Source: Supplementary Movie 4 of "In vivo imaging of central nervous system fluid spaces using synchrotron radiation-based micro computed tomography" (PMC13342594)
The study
The authors develop fast synchrotron X-ray micro computed tomography of the living mouse head, to image the spaces holding cerebrospinal fluid (CSF), follow solute spread and measure tissue motion.

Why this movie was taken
It is part of the contrast infusion series. A 12-week-old anaesthetised male C57BL/6J mouse (Mouse50, beamline ID17) received a barium nanoparticle contrast agent (ExiTron nano 12000, 480 mg Ba/ml) through a metal needle in the cisterna magna: 0.5 µl/min for the first 5 min of the series (2.5 µl in total), then the pump was stopped. The single panel is a reconstructed coronal slice through the tip of the infusion cannula. Grey level reports X-ray attenuation: strongly absorbing material, such as bone or barium, is brighter. Slices were rigidly registered to the first time point. Metal and motion can cause streaks. There are 50 scans, one every 30 s (10 s each), with the clock printed from 0.0 to 24.5 min. Voxel size is 6.45 µm; the scale bar length is not given in the text available.

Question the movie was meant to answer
How does the contrast agent distribution in this plane change over time during and after infusion, if at all?

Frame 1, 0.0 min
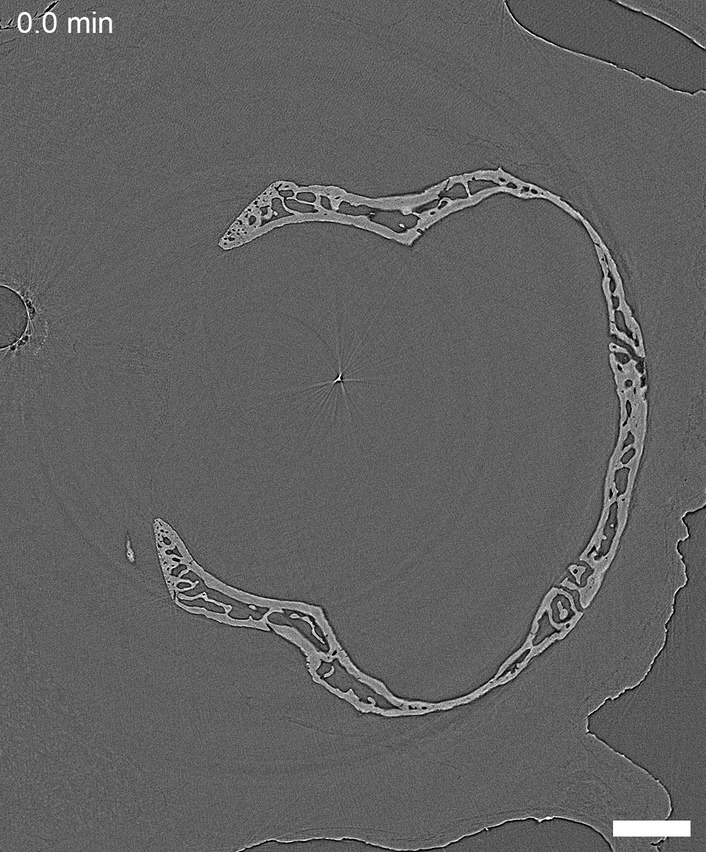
The system is the fluid-filled surroundings of the hindbrain in a living, anaesthetised mouse. The choroid plexuses secrete CSF into the ventricles, and it leaves the fourth ventricle to enter the cisterna magna between cerebellum and medulla. From there it spreads through the subarachnoid space, moved by pulsation and breathing, and drains along nerves, lymphatics and other outflow routes. The infusion will add barium nanoparticles at 0.5 µl/min, which exceeds most published estimates of mouse CSF secretion. Particles this large diffuse slowly, so any rapid spread would mainly report fluid movement, driven partly by the infusion itself.

At the start, the posterior skull, probably occipital bone, forms an incomplete ring of dense bone enclosing marrow spaces; its tapered ends may be the occipital condyles, with the opening facing ventrally. The air-filled ring beyond that gap is probably the airway. Inside the skull, the cannula tip is a small, very dense point with metal streaks. Brain and CSF attenuate X-rays almost equally, so cerebellum, brainstem and cistern cannot be told apart here. No barium pool or outlined CSF space is visible around the tip, although the metal could hide a minute deposit. This is effectively the pre-spread baseline.

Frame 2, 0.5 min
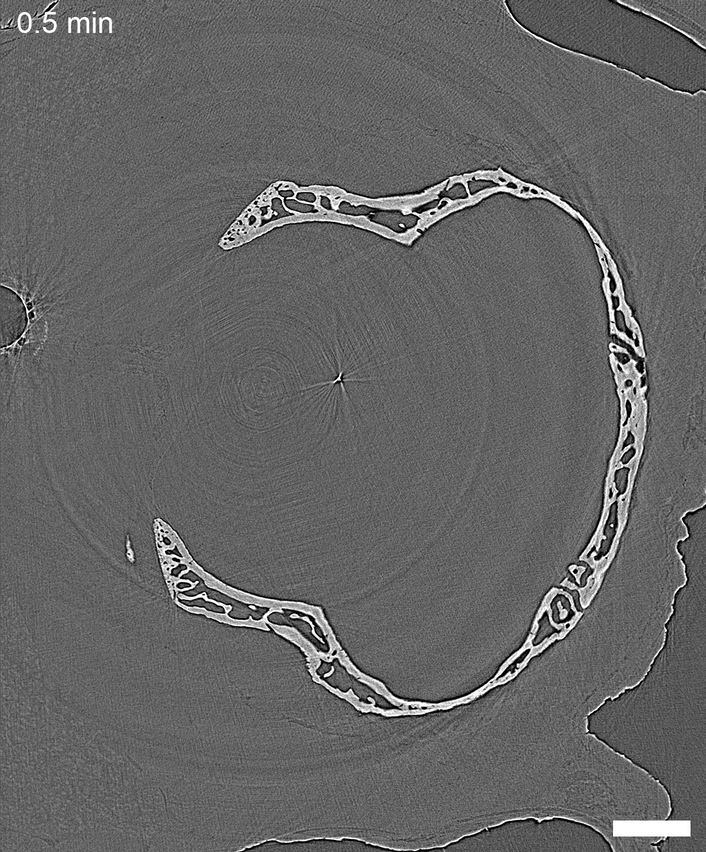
The CSF spaces around the cannula show no detectable filling yet. If the pump delivered as programmed, about 0.25 µl has entered. Held together undiluted, that volume would make a pool nearly 0.8 mm across, dense enough to stand out, yet the tissue and fluid beside the tip stay uniform and no cistern or subarachnoid space is outlined.

The agent has probably either not left the cannula in quantity, because tubing compliance or dead volume delays delivery, or is leaving this plane along the cistern, where CSF mixing dilutes it. The slice cannot separate these, and streaks could still hide a trace at the tip. The skull's bone and marrow spaces keep their shape, with no visible sign of displacement. The brighter bone and new concentric rings appear across the whole reconstruction, so they reflect imaging rather than barium uptake.

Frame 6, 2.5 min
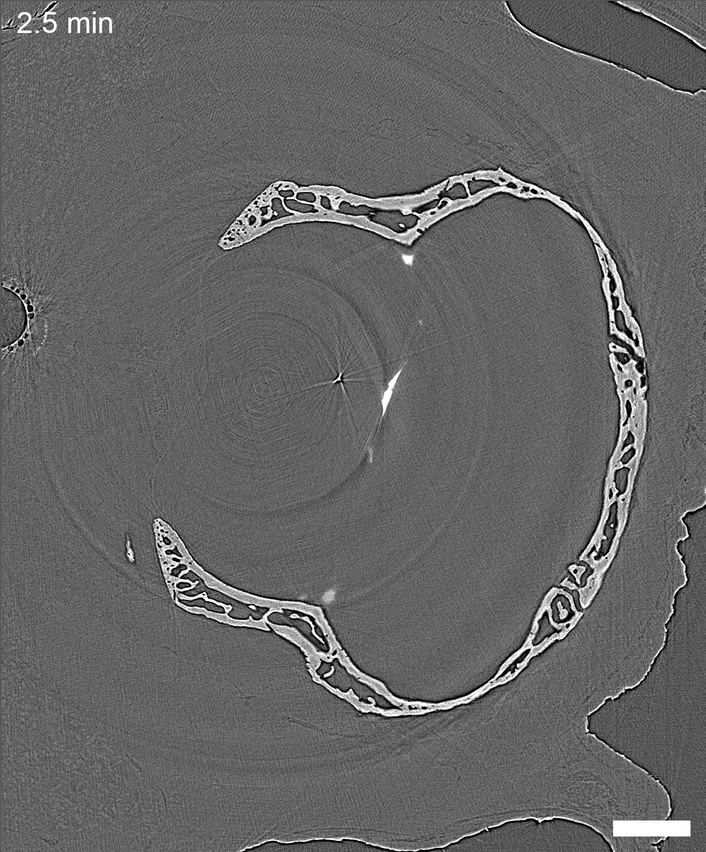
Barium has now entered the CSF spaces in this plane, and fluid flow must be carrying it. The tissue stays uniform through 1.5 min. At 2.0 min a dense, narrow pocket appears just dorsal to the cannula tip, probably in the cleft between cerebellum and medulla, either cisterna magna or caudal fourth ventricle. By 2.5 min it has lengthened mediolaterally, small patches continue its line on both sides, and separate pockets have filled beside the inner skull on left and right, one much denser.

Nanoparticles would diffuse only some tens of micrometres in 30 s, so infusion-driven flow, probably aided by pulsatile CSF motion, must have carried them laterally. The gaps suggest paths outside this slice, or films too thin to resolve. The lateral pockets could be lateral recesses or cerebellomedullary subarachnoid space. Unequal density suggests uneven delivery between sides.

The sharp-edged, concentrated pocket makes early loss by dilution less likely; late delivery or an out-of-plane route remains possible. The skull shows no visible displacement.

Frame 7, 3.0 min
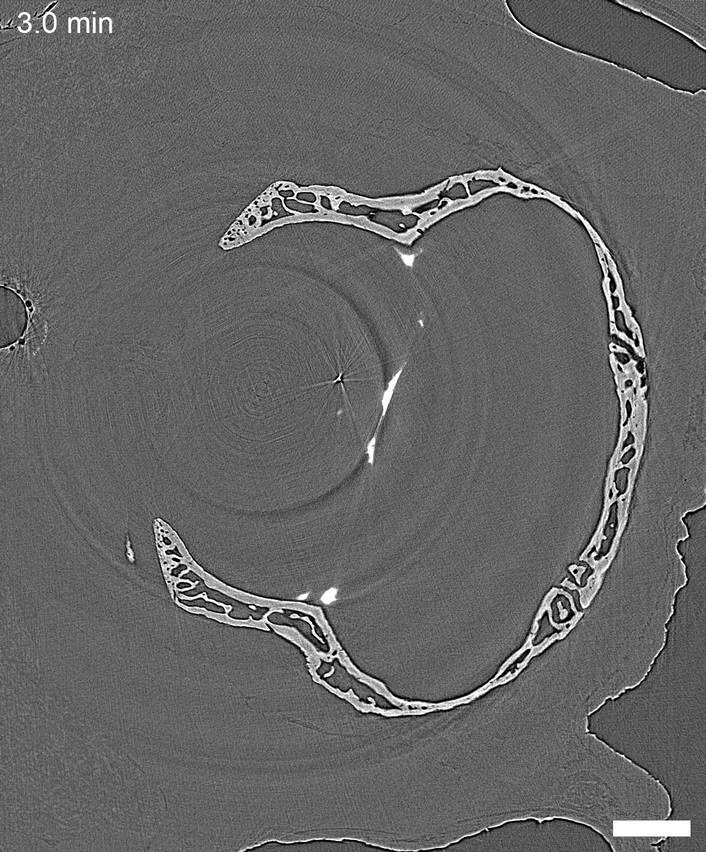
The infusion is still driving barium through connected CSF spaces, and the two sides are evening out. The paler lateral pocket is now dense too, with a denser companion beside the skull, while the opposite pocket has extended along the bone. Both reach the top of the display range, so small differences between them could be hidden, but the earlier asymmetry was largely a short lag in arrival. In the cleft, a thin film now joins the main pocket to a second, much denser one, supporting the idea that the gaps were narrow passages within one space. The authors report the peak attenuation in the cisterna magna by this time, with agent entering the subarachnoid space. That favours cistern for the cleft and subarachnoid space for the lateral pockets. How much CSF has already diluted the agent cannot be read here.

A small, faint spot now stands out near the midline, ventral to the cleft and probably about 0.4 mm from the cannula tip. It could be agent entering the caudal fourth ventricle or central canal; that distance makes a leak along the cannula less likely, but not impossible. The surrounding brain stays uniform, so there is no detectable spread into tissue.

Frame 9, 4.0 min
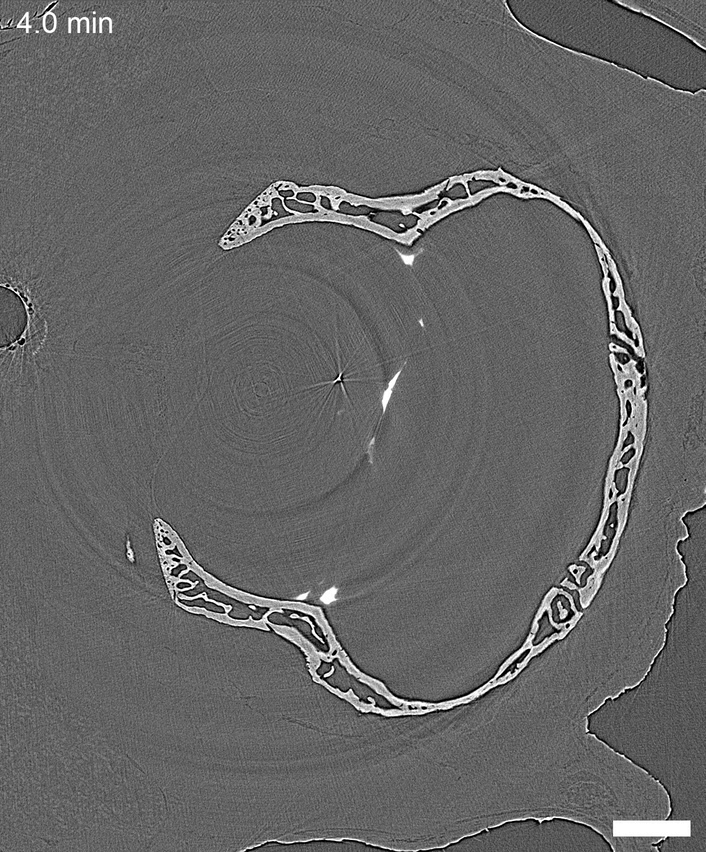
CSF, or a much more dilute mixture, is now replacing barium in one part of the cleft, even though the pump is programmed to run until 5 min. Through 3.5 min the filled spaces hold nearly steady. By 4.0 min the second cleft pocket has paled sharply while keeping a faint outline, whereas the neighbouring main pocket and the lateral pockets beside the skull remain dense. Filling is therefore local and reversible, not a steady build-up.

Diffusion is too slow to clear the pocket in 30 s, so the agent probably moved out with fluid, perhaps because the infusion jet or pulsatile CSF flow was redirected. Settling of the dense suspension, or a slight shift of the cleft relative to this slice, could also contribute.

The faint spot near the cannula fades at the same time. That favours agent in a fluid space over a trapped leak, though streaks make this uncertain. The brain tissue shows no detectable uptake.

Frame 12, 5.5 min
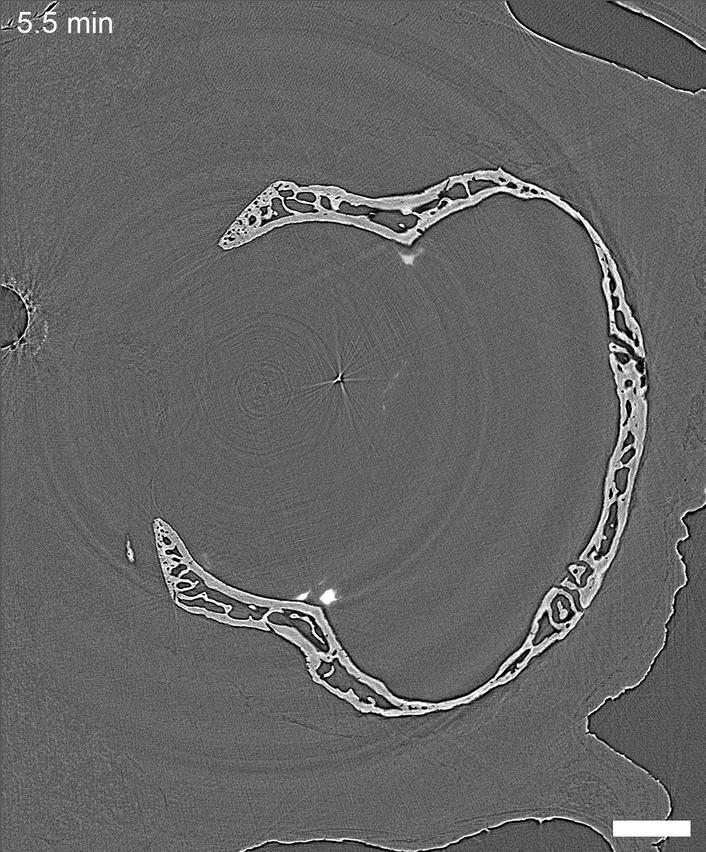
CSF, or much weaker suspension, has now almost fully replaced barium in the central cleft. By 4.5 min the second cleft pocket and the small patch lateral to the main pocket have gone. The main pocket then thins unevenly, with a dense part beside a paler part at 5.0 min, and only a faint trace remains at 5.5 min. This loss began before the programmed pump stop, so stopping infusion cannot be its sole cause, though it may have speeded the final drop.

Nanoparticle diffusion is too slow for this, and no spreading halo appears in the brain, so the agent most likely left this plane along connected CSF spaces. Sinking of the heavy suspension, or cleft narrowing as pressure fell, may have helped. As the cleft empties, a faint patch appears inside the condyle on one side from 4.5 min and strengthens through 5.5 min. It is probably dilute agent moving ventrally through the subarachnoid space around the medulla. The lateral pocket on that side stays dense, while the opposite one pales steadily. The sides' earlier evening-out was therefore temporary, and exchange or drainage probably differs between them.

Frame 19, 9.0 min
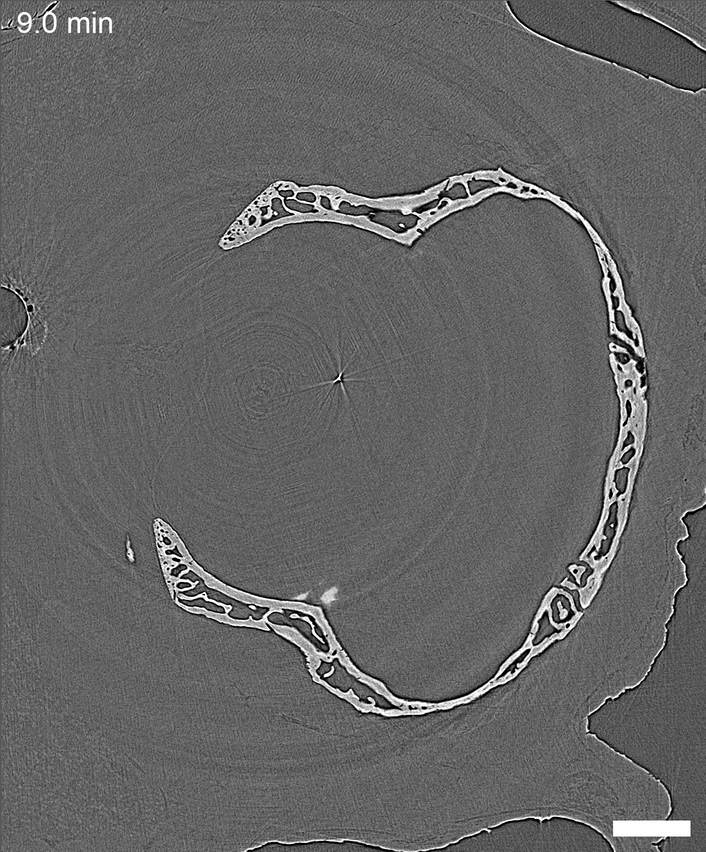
With the pump programmed off, CSF is clearing barium from this plane, in the same side order as before. The last trace in the central cleft goes by about 6.5 min. The lateral pocket that had already paled then fades steadily, halving about every 1.5 min, and is almost undetectable by 9.0 min. The opposite pocket shrinks in its densest part from about 6.5 min and by 9.0 min has lost roughly a quarter to a third of its visible density, though it and its companion keep their outlines. Retention on that side was therefore slower clearance, roughly threefold, not a permanent trap.

The losses continue without infusion, so pump-driven flow is not required; pulsatile mixing and CSF flow probably carry the agent to other levels. Bulk CSF secretion over these minutes would replace only a small part of the total CSF volume, making local redistribution likelier than drainage from the head. Single 110 nm particles (size from PMC3184160) should settle only a few micrometres in this time, so sinking could matter only if the heavy suspension moved as a whole or the particles clumped. The patch inside the condyle fades over the same minutes, almost gone by 9.0 min, as dilute agent moving on would, and the brain shows no detectable uptake.

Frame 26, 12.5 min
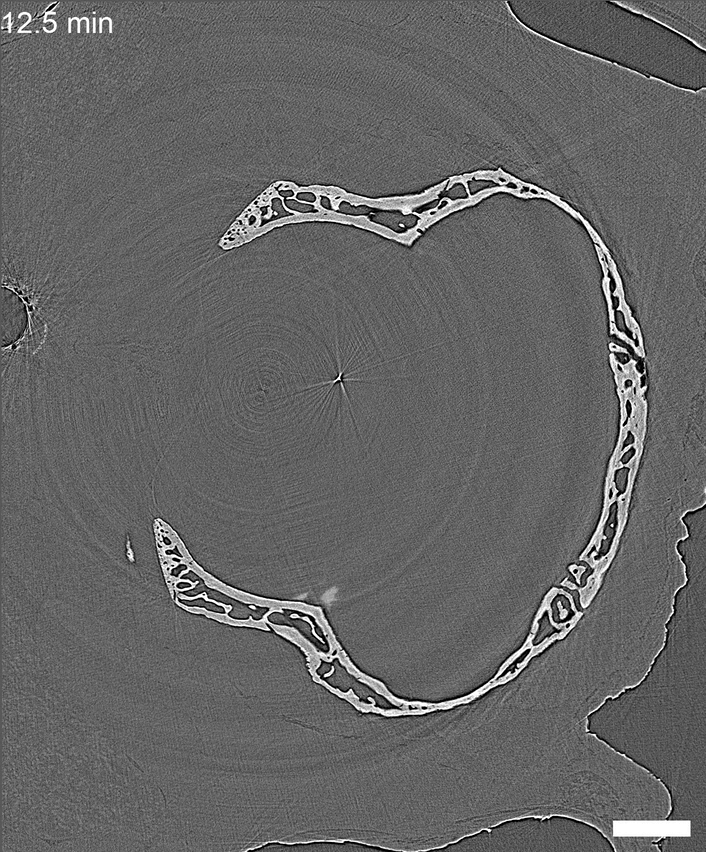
CSF is still diluting the last barium in this plane, but more slowly than it cleared the cleft. The retaining lateral pocket loses about two fifths of its density from 9.0 to 12.5 min, halving roughly every 5 min with no sudden step, and its small companion beside the skull pales along with it but stays visible. The larger pocket keeps its position and approximate outline, so the agent is thinning throughout the space rather than retreating behind an advancing front of clear fluid.

That pattern suggests slow mixing through narrow connections, probably driven by cardiac and respiratory pulsation. Nanoparticle diffusion over these minutes would spread only tens of micrometres, so it could soften the edges but hardly dilute the whole pocket, unless the pocket is very thin across the slice. Slow sinking of the heavier suspension out of this plane could look similar.

The cleft and the opposite lateral space do not refill, giving no sign here of returning agent or delayed release from the cannula. The brain shows no detectable uptake, although dilute agent could escape detection.

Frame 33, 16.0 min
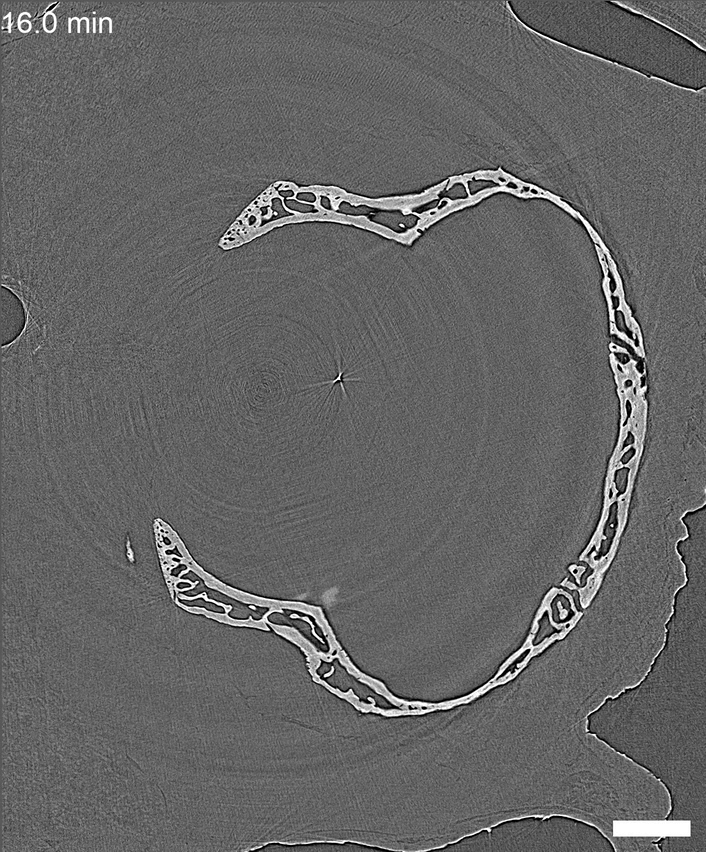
CSF is still thinning the last barium on the retaining side, and only slightly over these 3.5 min. The lateral pocket beside the skull loses about a fifth of its density, most of it before 15.0 min, but keeps its place and outline, and its small companion remains faint. Slow exchange through narrow connections would give this pattern, since each exchange removes less agent as the pocket becomes dilute. Sinking of the suspension out of plane remains possible. The cleft and opposite lateral space stay clear, and the brain shows no detectable uptake.

The clearest change is outside the CSF system. Until 14.0 min, what look like small air bubbles line the probable airway; they shrink at 14.5 min, and by 15.0 min its wall is smooth and stays so at 16.0 min. The bubbles were probably froth in airway secretions, which then burst or were moved by breathing or swallowing. A dotted, dense arc beside the airway, perhaps mineralised cartilage, stays in place in this slice throughout, so gross sliding of the airway through the slice is a less likely cause, although a small shift of the lining is possible. Nothing links this to the barium, whose slow fading shows no step at that time.

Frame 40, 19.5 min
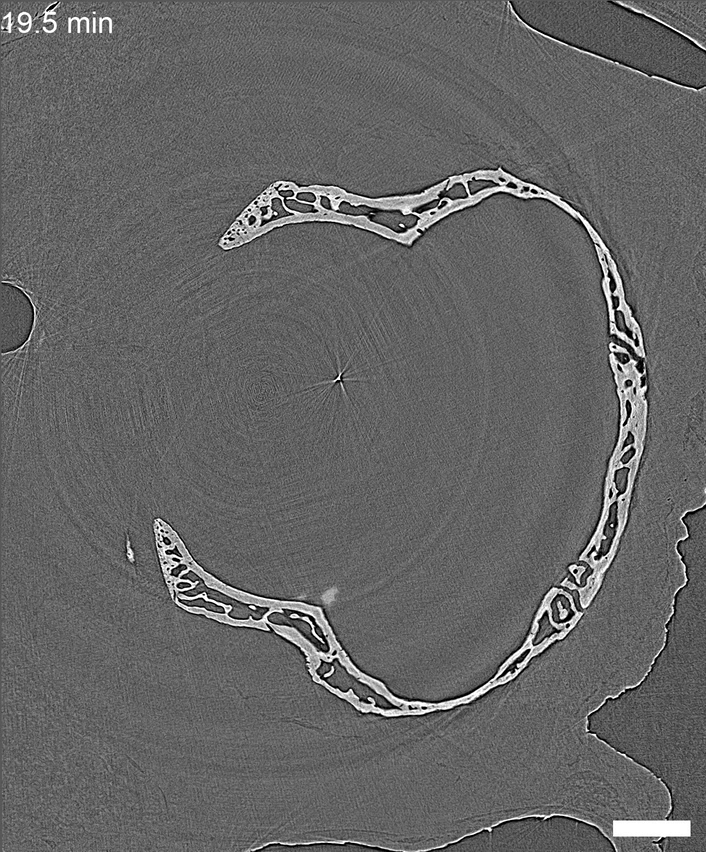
CSF shows no further net clearance on the retaining side over these 3.5 min; the barium there even strengthens a little. The lateral pocket beside the skull holds its 16.0 min density at first, then rises gently to about a third above it at 19.5 min, with a sharper, more compact outline, while its small companion stays faint and does not brighten. Steady mixing would only keep thinning the pocket. Some agent may have returned from neighbouring CSF, or a small movement of the pocket may have brought a denser part into the slice. The earlier view that this side merely clears more slowly is therefore incomplete. The cleft and opposite lateral space stay clear, and the brain shows no detectable uptake.

Outside the CSF system, the probable airway moves closer to the skull base by roughly 0.1 mm, with more of its round lumen in the slice, mostly by 17.5 min, and then stays there. The dotted arc beside it fades and breaks up at the same time, so the airway probably now slides relative to this slice, after the bubbles had already gone. A slow change in neck or airway position under anaesthesia is likely. The skull and barium pocket keep their places.

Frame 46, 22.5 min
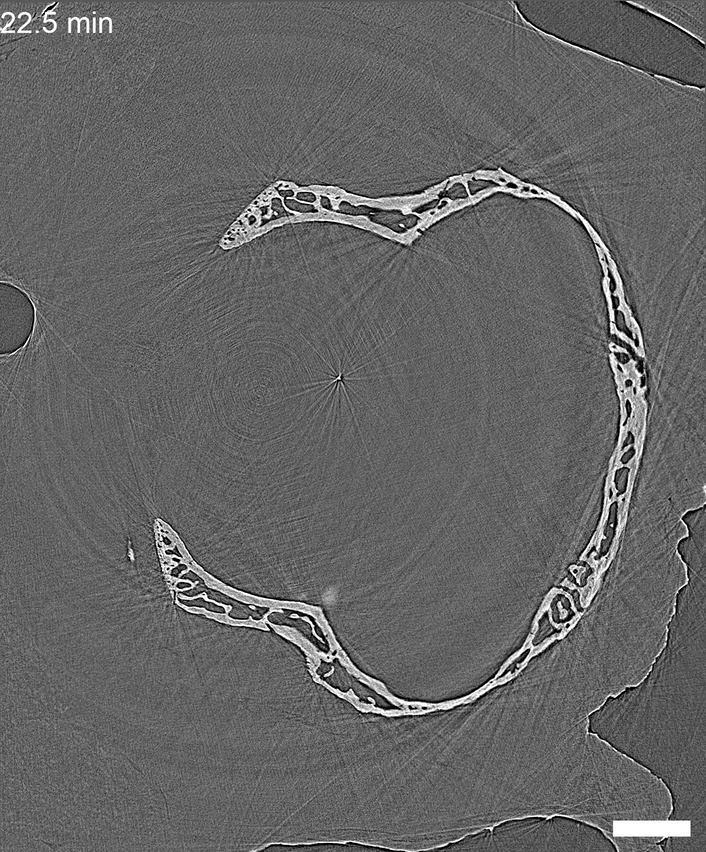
CSF still holds the last barium on the retaining side with little net loss. The lateral pocket beside the skull falls back from its 19.5 min high to its 16.0 min density by 20.5 min and then stays level to 22.5 min, becoming softer-edged, while its companion is faint. The rise was therefore brief, as agent sloshing between neighbouring spaces or a small movement of the pocket relative to the slice would give, and not a lasting return of agent. The level stretch on either side of it shows that dilution has nearly stalled: some agent may sit in a poorly exchanged corner, may have stuck to pia or arachnoid, or may be in near balance with similarly dilute CSF around it. The softer edges are less certain, because motion can blur a faint pocket. The cleft and opposite lateral space do not refill, and the brain shows no detectable uptake.

The animal itself probably begins to move more within each 10 s scan: fine streaks spread from the bone edges at 22.0 min and strengthen at 22.5 min. Deeper or gasping breaths, or lightening anaesthesia, could cause this, but these frames cannot identify the source. The skull keeps its shape, and no burst of barium movement accompanies the motion.

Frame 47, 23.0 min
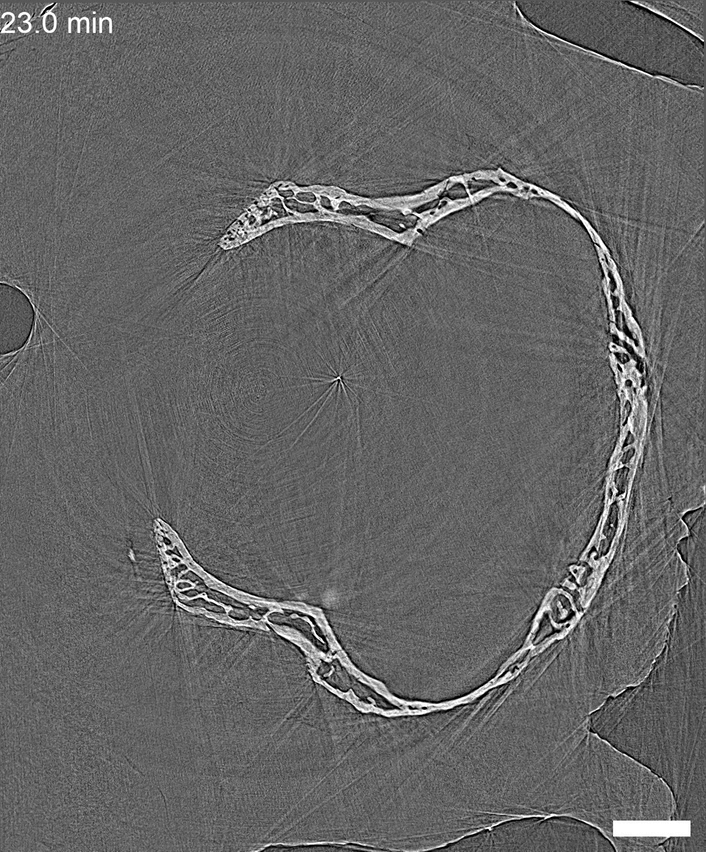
The animal's head is probably moving more during the 10 s scan than it was at 22.5 min. Streaks from the bone edges are stronger and longer, and the fine bony struts around the marrow spaces look smeared or doubled in places, so the skull itself is shifting, not only the soft tissue. The airway edge also gains streaks. Deeper or gasping breaths, or lightening anaesthesia, remain the likeliest causes, but one slice cannot choose between them. Alignment between scans cannot undo movement within one, and the skull returns to the same overall shape and place.

The last barium on the retaining side stays beside the skull as a paler, more diffuse patch. Motion blur alone could do this, so it is not good evidence for faster CSF clearance. The cleft and opposite lateral space show no refilling, so the movement has not visibly pushed agent back into this plane. No brain uptake is detectable, though the streaks now make faint signal harder to exclude.

